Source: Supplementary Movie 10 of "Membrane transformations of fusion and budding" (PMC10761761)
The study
The authors review live super-resolution (STED) imaging of how the plasma membrane changes shape during exocytosis and endocytosis, mainly in bovine adrenal chromaffin cells in primary culture stimulated with a 1-s depolarization.

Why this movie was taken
It is one of several examples of endocytic membrane shape at the cell bottom. It shows a single XZ (side-view) plane, with the cell interior above and a thin layer of bath solution and the coverslip (not visible) below. Green is PH-G, a fluorescent PH domain that binds PtdIns(4,5)P2 and labels the cytosol-facing leaflet of the plasma membrane. Red is Atto 532 (A532), a cell-impermeable dye in the bath that marks spaces filled with extracellular solution; under strong excitation it bleaches, so its signal in a small space depends on exchange with the bath. Panels: green on top, red in the middle, merge at the bottom. Frame width is about 1.6 µm (unit symbol partly lost in the description). Played in real time; the frame interval and the time relative to depolarization are not stated.

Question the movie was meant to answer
Does the shape of the membrane profile, or its connection to the bath, change over time, and how does the dye signal behave?

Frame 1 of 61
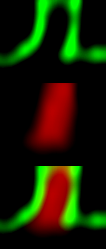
The plasma membrane at the base of this chromaffin cell is folded into a deep, open invagination, the kind of intermediate that endocytosis could turn into a vesicle. In these excitable neuroendocrine cells, depolarization opens calcium channels, and the calcium that enters triggers granule fusion and then membrane retrieval. Work in this cell type shows that flat membrane can be pulled into a Λ-shaped pit, that its base can narrow to give an Ω shape, and that dynamin-driven constriction can close the pore into an O; actin supplies much of the pulling force.

PH-G bound to PtdIns(4,5)P2 traces the membrane's cytosolic leaflet along two tall walls that join at a dimmer roof near the frame's upper limit. One wall flares gradually into the basal membrane, while the other ends in a thickened lip leaning toward the mouth, so the profile lies between Λ and Ω. The mouth is still wide, probably a few hundred nanometres, and A532 fills the lumen down through it, so the pit is continuous with the bath.

The test is whether the mouth narrows and closes. A sealed pit should lose A532 to bleaching while PH-G persists, whereas an open one should be replenished. One frame cannot tell whether this pit is forming, stable or left from granule fusion.

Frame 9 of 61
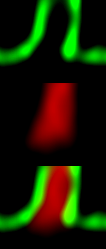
The pit stays open to the bath and is not moving toward closure. A532 holds its intensity, or brightens very slightly, through the lumen, as expected if fresh dye diffuses in through a wide mouth as fast as the excitation bleaches it; only at the mouth itself does it dim a little. The base has not constricted: the thickened lip has drawn back from the mouth, if anything, and the gap remains about 370 nm.

The membrane is still mobile, mainly at the deep end. The roof becomes fainter at the frame's upper limit and the upper lumen widens from roughly 170 to 260 nm, so the visible profile tapers less rather than becoming more Λ-like. The roof may have been pulled slightly deeper into the cell, probably by actin, but drift or local PH-G loss would look the same. The outer face of the flared wall shifts inward only slightly at its upper end. The basal membrane beyond that wall becomes more PH-G-labelled and level, perhaps as membrane slides in or out of this optical plane or as PtdIns(4,5)P2 redistributes. These shifts are small, so net deepening remains unproven.

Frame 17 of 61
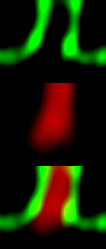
The pit stays open, but its membrane is reshaping around the mouth. PH-G on the flared wall, at first a fairly even band, gathers over this interval into a thicker patch just above the base, and that patch bulges toward the lumen. The opposite lip becomes rounder and draws slightly farther from the basal plane. The gap between these two shoulders narrows modestly, by about a fifth, yet is still roughly 300 nm, far wider than a pore about to close. Because the mouth is now slightly narrower than the lumen above it, the profile begins to look like an Ω with a wide pore. Local PtdIns(4,5)P2 enrichment, or membrane folding or tilting within the optical section, could explain the thickening; early constriction is possible but unproven.

The middle of the flared wall also moves about 25 nm toward the lumen, while only its uppermost end shifts back outward, so the wall bows inward rather than moving as a whole.

A532 still fills the lumen, but its brightest zone moves from the upper lumen toward the mouth. Exchange may be slightly slower deep in the pit, though a changing lumen width within the section could do the same. There is no loss of dye that would indicate sealing.

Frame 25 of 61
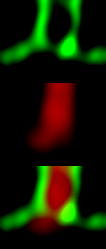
The pit now constricts at its base, moving from an open profile toward an Ω or even an O shape. The flared wall steepens and its foot swings toward the lip, slowly at first and then faster, until the roughly 300 nm gap is spanned by faint PH-G. This supports the early constriction that was only a possibility before. In this cell type, base and pore constriction is attributed to dynamin (PMC9237132), and pore closure also requires clathrin (PMC11166961); neither is labelled here.

The bridge does not prove fission. A pore below STED resolution, about 60 nm in this group's work, could be blurred over and still pass dye, or the rim of an off-centre pore could have entered this optical plane. A532 still fills the lumen and has dimmed only slightly, with a weaker pool remaining below the bridge. Either a narrow pore still admits dye, or closure is too recent for bleaching to show.

PH-G also thins between the lip and the neighbouring basal membrane, perhaps because that membrane bends out of plane or loses PtdIns(4,5)P2 locally.

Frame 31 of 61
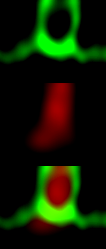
The pit's base is now closed in this plane, giving an O-like profile still attached to the basal membrane. The faint PH-G bridge becomes continuous within the first few frames, then thickens more slowly into a strong cup joining both shoulders. The lumen above rounds into an oval, as expected when constriction takes a pit from Ω to O. A pore rim moving into the plane is now less likely but not excluded. The cup is thicker than the walls, perhaps because the vesicle floor and the plasma membrane beneath it lie too close to resolve, or because PtdIns(4,5)P2 has accumulated there.

The dye has not yet confirmed sealing. A532 narrows and dims modestly inside, but the pool below the cup dims too, so the loss is not specific to an isolated lumen. A narrow pore or incomplete bleaching remains possible.

Beside the lip, PH-G regains continuity with the basal membrane, so the earlier thinning there was temporary.

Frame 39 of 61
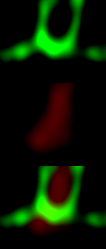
The constricted pit now behaves like a compartment cut off, or nearly cut off, from the bath. A532 in its lumen fades steadily to about half or less of its starting signal, while the pool just below the PH-G cup stays nearly constant and ends up at least as bright. That selectivity was missing before. It is what bleaching without resupply should produce once the pore has closed or become too narrow to replenish dye. The oval lumen does not shrink, so collapse is an unlikely cause, although drift of the lumen out of plane could contribute. The remaining dye overlapping the cup may be blur or a residual pore.

The PH-G cup persists, so the base is not reopening. On one side, PH-G thins again until the cup loses its visible link to the basal membrane; the other side stays attached, so release is not shown. The roof fades and the lumen extends upward beyond the frame, leaving a complete O unconfirmed.

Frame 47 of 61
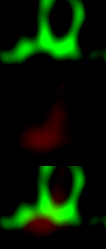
The nearly isolated lumen has now lost most of its dye, which strengthens the case that the pore has closed or become too narrow to matter. A532 fades steadily until the upper lumen is almost dark, while the bath pool beneath the cup keeps its intensity and spreads under the arched basal membrane. The PH-G-lined oval keeps its width and its lip-side wall bows outward, so collapse does not explain the loss.

A weak A532 remnant lingers just above the cup, and over the last few frames it stops fading even as the upper lumen goes dark. Free dye should mix across so small a lumen within milliseconds, so a lasting gradient is not simply slow bleaching. It could be blur from the bath pool, a pocket of bath solution lying partly out of the plane, or a slight leak; this view does not separate them. The cup also develops a dimmer notch between two PH-G-rich patches, close to that remnant; this could mark a residual pore or PtdIns(4,5)P2 redistribution.

The basal membrane beyond the lip nearly disappears, perhaps by leaving the plane. The opposite side stays attached, so the profile has not been released.

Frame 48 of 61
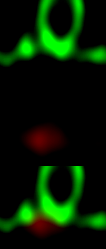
The lumen no longer shows detectable A532, while the bath pool beneath the cup is somewhat brighter. The PH-G oval keeps nearly the same size, so the lumen has not collapsed, and sealing followed by bleaching without resupply remains the best reading. How the last dye was lost is not shown: membrane and dye change together far more than between any other neighbouring frames, about as much as they usually do over eight frames, so this step probably spans a break in the record or a shift of the optical plane. It cannot be read as a leak shutting within one frame. Blur from the brighter bath pool alone would have left the remnant above the cup, unless the plane moved.

Across the same step, the notch in the PH-G cup gives way to a smooth floor, with no sign of a residual pore there in this view. Basal membrane beyond the lip is visible again, faintly linked to the cup, so its absence was temporary or due to the plane. On the flared side, the PH-G patch is brighter and more separate, and its link to the cup is dimmer. The profile remains near the plasma membrane, with release unproven.

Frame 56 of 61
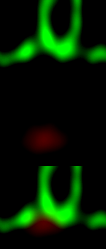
The lumen stays without detectable A532 while the bath pool still lies directly beneath the PH-G cup, as expected if it is sealed. A pore that reopened for long should have let dye back in, so the sustained darkness argues for stable closure; a very brief flicker or a trace of dye could go unseen, because even the bath under the flat basal membrane reads as dark here. The bath pool dims by about a quarter early in the interval and then levels off, perhaps by bleaching in the thin layer of solution or by narrowing of that layer. This makes it a slightly weaker reference now, but the lumen lost most of its dye while the pool was steady.

The cup separates slightly again into two PH-G-rich patches with a shallow crease. Without dye entry, uneven PtdIns(4,5)P2 or membrane folding is likelier than a reopening pore.

Along the lip-side wall, PH-G enrichment first passes from the upper part to the middle, and only later does the wall dim as a whole. Over the same early frames the lumen narrows modestly, from about 400 to 350 nm. Pulling, slow shape relaxation or a shifting optical section could do this. The flared-side node stretches along the basal membrane and its link to the cup recovers slightly; the lip-side link weakens by about half and then partly returns. The closed profile therefore remains at the plasma membrane.

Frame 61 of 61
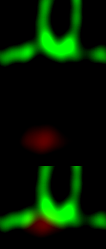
The pit ends the movie as a closed compartment without detectable dye, still at the base of the cell. Its lumen stays dark while A532 in the bath pool below brightens modestly. Available dye is therefore not entering in visible amounts, which strengthens the case for lasting closure. The pool's partial recovery also makes irreversible bleaching a poor explanation for its earlier dimming; a changing solution layer or dye exchange fits better.

The crease in the PH-G cup fills within the first frame or two, and the floor stays continuous, again favouring membrane rearrangement or uneven PtdIns(4,5)P2 over a pore. The flared-side node then spreads more slowly into the basal membrane, which becomes more evenly labelled, perhaps as lipid redistributes or the membrane relaxes.

The lip-side link to the basal membrane remains faint, the flared-side link is somewhat stronger, and the cup has not moved inward. Across the movie, base constriction precedes selective dye loss, as expected for closure through Ω to O, but the unseen roof and single plane leave full vesicle release unproven.

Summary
Chromaffin cells retrieve plasma membrane after exocytosis by folding it inward and pinching the fold off. Other work in these cells attributes the pull to actin with dynamin and the constriction to dynamin (PMC9237132), with clathrin also needed for pore closure (PMC11166961); none is labelled here. The frame interval is not stated, so times are frame numbers. Neighbouring frames appear to be averaged over about eight, which blurs exact timing.

At frame 1, PH-G outlines a deep pit between Λ and Ω, its wide mouth filled with A532 continuous with the bath. Through frame 17 the pit stays open, while PH-G thickens on the flared wall and the mouth narrows modestly, from about 360 to 300 nm. By frame 25 that wall has swung toward the opposite lip and faint PH-G spans the gap; by frame 31 a thick cup closes the base in this plane. Lumen and bath dye at first dim together, but from about frame 32 the lumen fades selectively. At frame 47 only a remnant is left; at frame 48, across what is probably a break in the record or a plane shift, no dye is detectable, and none returns by frame 61 despite dye just below. The closed profile stays at the plasma membrane.

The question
Yes: both shape and bath connection change. The base goes from open (frames 1–17) to bridged (frame 25) and closed (frame 31), an Ω-to-O-like transition. A532 first stays bright, then fades selectively (about frames 32–47) and is undetectable from frame 48, while PH-G and the bath pool persist. This fits pore closure followed by bleaching without resupply, the criterion used in this cell type (PMC9237132); lumen collapse is unlikely because the oval remains.

The movie answers clearly that profile and dye behaviour change, and strongly supports closure. It answers only partly when the pore sealed and whether a vesicle was released: the roof lies outside the frame, a single plane can miss an off-centre pore, and the last dye loss falls at the break.

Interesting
1. PH-G spans the mouth at frames 25–26, but selective dye loss starts only about six frames later. In related work a profile whose pore is too narrow to see (under about 60 nm) can still admit A532, and dye in a closed vesicle bleaches over 1.5–3.5 s (PMC9237132), so a narrow pore or slow bleaching could each explain it. Confidence in the lag is moderate, because it is no longer than the averaging window; in its cause low. Test: record unaveraged frames, measure bleaching in fully sealed vesicles, or quench a pH-sensitive lumenal probe with acid bath.

2. The cup remains PH-G-rich after apparent closure, although depolarization in these cells converts PtdIns(4,5)P2 to PtdIns4P through synaptojanin, and this conversion promotes pore closure (PMC12526769). PtdIns(4,5)P2 may persist here, or vesicle floor and plasma membrane may be unresolved. Confidence is moderate for the enrichment, low for its meaning. Test: image a general membrane marker and a PtdIns4P probe with PH-G through closure.

3. The closed profile does not move inward, and its links to the basal membrane fade and return; on the flared side, a PH-G patch stands out as a node after the break (frame 48) and later spreads. A tether, perhaps actin, might hold it, or links may leave the plane. Confidence is low. Test: volumetric STED with labelled actin, with and without actin disruption.

